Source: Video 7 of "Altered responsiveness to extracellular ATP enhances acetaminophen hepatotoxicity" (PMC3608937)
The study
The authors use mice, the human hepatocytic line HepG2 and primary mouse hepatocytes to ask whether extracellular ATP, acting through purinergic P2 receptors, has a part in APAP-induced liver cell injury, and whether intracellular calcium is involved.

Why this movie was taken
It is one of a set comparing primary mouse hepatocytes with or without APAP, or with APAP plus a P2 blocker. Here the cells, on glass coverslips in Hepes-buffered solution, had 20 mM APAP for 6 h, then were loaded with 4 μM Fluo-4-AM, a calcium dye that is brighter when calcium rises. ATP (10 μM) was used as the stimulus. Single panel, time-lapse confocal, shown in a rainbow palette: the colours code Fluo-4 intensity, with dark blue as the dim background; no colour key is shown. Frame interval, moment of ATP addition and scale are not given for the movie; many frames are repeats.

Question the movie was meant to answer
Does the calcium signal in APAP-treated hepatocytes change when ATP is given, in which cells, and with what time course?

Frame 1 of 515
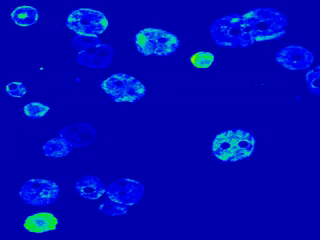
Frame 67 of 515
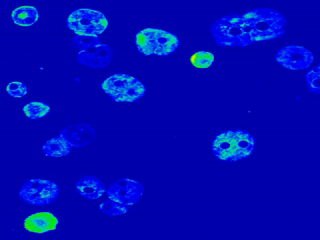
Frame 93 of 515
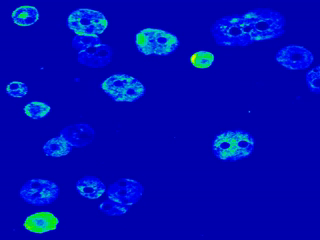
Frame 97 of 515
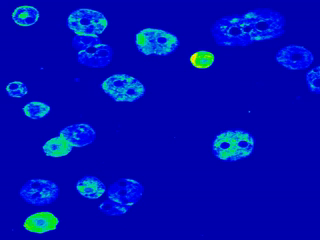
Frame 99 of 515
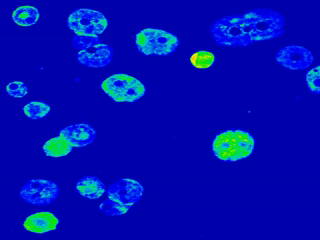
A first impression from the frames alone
Some nuclei stay filled with Fluo-4 signal long after the response, so the resting dark-nucleus pattern does not return. Seen: before the response these cells have nuclei darker than the cytoplasm. At the end their nuclei are no longer clearly dark, even in the left-hand and lower cells, whose total signal has fallen close to its starting level. The uppermost cell regains a dark nuclear area, so the change is not universal. Inference: nuclear calcium may recover more slowly than cytosolic calcium. Alternatively, dye or dye-protein complexes may have redistributed into the nucleus, or nuclear barrier or volume may have changed in injured cells. This differs from the initial nuclear lag because it concerns the end state. Focus shift is a rival, but these nuclei were dark in both focus states before the response.

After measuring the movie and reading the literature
Liver-cell nuclei stay lit after ATP
After ATP, 15 of 18 measured nuclei in acetaminophen-treated liver cells stay no longer clearly dark to the end of the movie, which is more simply explained by raised calcium throughout the cell plus fading of a steady glow outside the nucleus than by nuclei recovering more slowly.

The decisive test, a calcium-insensitive dye or nuclear sensor, cannot be run on this movie, so what follows separates a confirmed observation from an inferred cause.

Before ATP, these hepatocytes show nuclei as dark holes in a grainy cytoplasm. After ATP the holes fill and mostly do not reopen. In 18 spots outlined only on pre-ATP frames, the nucleus/ring ratio rose in all 18, from a median 0.16 to 1.13 at the peak and 1.05 at the end; 15 of 18 finish at 0.74 or higher. In the big cell the ring goes 104 to 105 while a nucleus goes 4 to 101, which does not depend on palette scaling. Cells did not move, and vacuoles in the same cell stay dark. The first reader understated how common it is, and the uppermost cell is not an exception.

The proposed slower nuclear recovery is not supported, though not excluded. The ring was already fading before ATP, by 7-30% per 100 frames. I fixed that rate, fitted a fading glow plus a share of the nuclear signal on frames 64-300, and predicted the end of the movie. The ring was predicted within 7% in 15 of 18 spots; without fading it was overshot in all 18. With this correction the nucleus kept clearly more of its rise in only 1 of 17 responding spots. The simplest reading is that calcium stays raised throughout the cell while an extranuclear glow fades, so the contrast that made nuclei dark does not return.

Several results weaken this. With no correction nuclei retain more in 17 of 17, and with a slower fade (0.05 per 100 frames) in 14 of 17. Rates fitted after ATP are mostly lower than before it; an unresponsive bright cell faded more slowly; and the cytoplasmic grain brightened at the peak in 6 of 7 regions, unlike a calcium-blind pool. I therefore give it 60%.

In other movies, nuclei reached ring level in 3 of 5 (APAP Video 8), 2 of 3 (suramin) and 0 of 4 (control), one field each. That control difference fits either the paper's sustained calcium or a changed nucleus in injured cells.

The source paper plots sustained whole-cell signals, and Figure 5G shows this field with filled nuclei, uncommented. Slower nuclear decay and altered Fluo-4 affinity are known in heart cells; free nuclear entry with equal decay is known in neurons. What remains is a per-nucleus measurement and a caution: in these movies, ring or whole-cell percent-of-baseline values may understate how long calcium stays high.

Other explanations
Nuclear calcium truly recovers more slowly: about 18%. For: raw, the nucleus keeps a larger share of its rise in 17 of 17 responding spots, and still in 14 of 17 if fading is only 0.05 per 100 frames. Against: that advantage goes at the rate measured in the rings themselves (1 of 17); N/C falls after the peak in many cells (1.25 -> 1.08 in the isolated cell), though it rises late in lower-cluster nuclei (1.61 -> 1.72; 1.08 -> 1.22; 1.90 -> 2.09) and one other (1.42 -> 1.49).

Dye or dye-protein moved into the nucleus, or a changed barrier in injured cells: about 17%. For: 15 of 18 APAP nuclei end at 0.74 or higher against 0 of 4 control nuclei; two lower-cluster nuclei keep 0.66-0.71 of their rise. Against: filling follows the ring within 0-8 frames in 17 of 18 spots, most nuclei then decline, and one Video 8 nucleus returned to 82 from a start of 75 and refilled (1 of 5; focus drift there, texture correlation 0.65).

Different Fluo-4 affinity in the nucleus: a likely contributor to N/C above 1; does not alone explain hysteresis.

Focus, drift or scaling: about 5%. Against: registration, texture, vacuoles that stay dark.

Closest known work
Nearest opened: PMC6373492, Fluo-4 in cardiac myocytes: nuclear transients are delayed and decay more slowly, diastolic nuclear calcium is higher, and Fluo-4 has a lower apparent Kd in the nucleus. Same: compartment difference and dye caveat. Differs: heart cells, millisecond beats. It favours the slow-recovery rival.

PMC3608937 (opened, source): same movie, sustained whole-cell signal; no nucleus/cytosol comparison.

PMC1950097 (opened), Fluo-4 in hippocampal neurons: no detectable nucleus/cytosol difference at rest, peak or decay. Supports a shared signal.

PMC3093572 (could not be opened): in situ nuclear calibration. PMC8467696 (search hit only): abstract says nuclear calcium mirrors cytosolic.

What is left as new: only the per-nucleus measurement in APAP hepatocytes, and the point that ring fading can mimic persistent nuclear filling. Searches did not find it in print, but they covered only open papers' titles and abstracts.

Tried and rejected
Drift or gross focus change: registration and texture. General filling of dark spots: vacuoles and most other minima stay dark. No fading: overshoots the late ring in 18 of 18 spots. A first bounded fit stuck at 0.50, discarded and redone. Grain contrast as an independent marker of the fading pool: did not confirm it. APAP versus control N/C, p=0.001: not used as a drug effect, single fields and pseudoreplicated nuclei. Side finding: 1 of 3 suramin nuclei measured rose strongly (67 -> 399), at odds with 'totally abrogated'; one field.

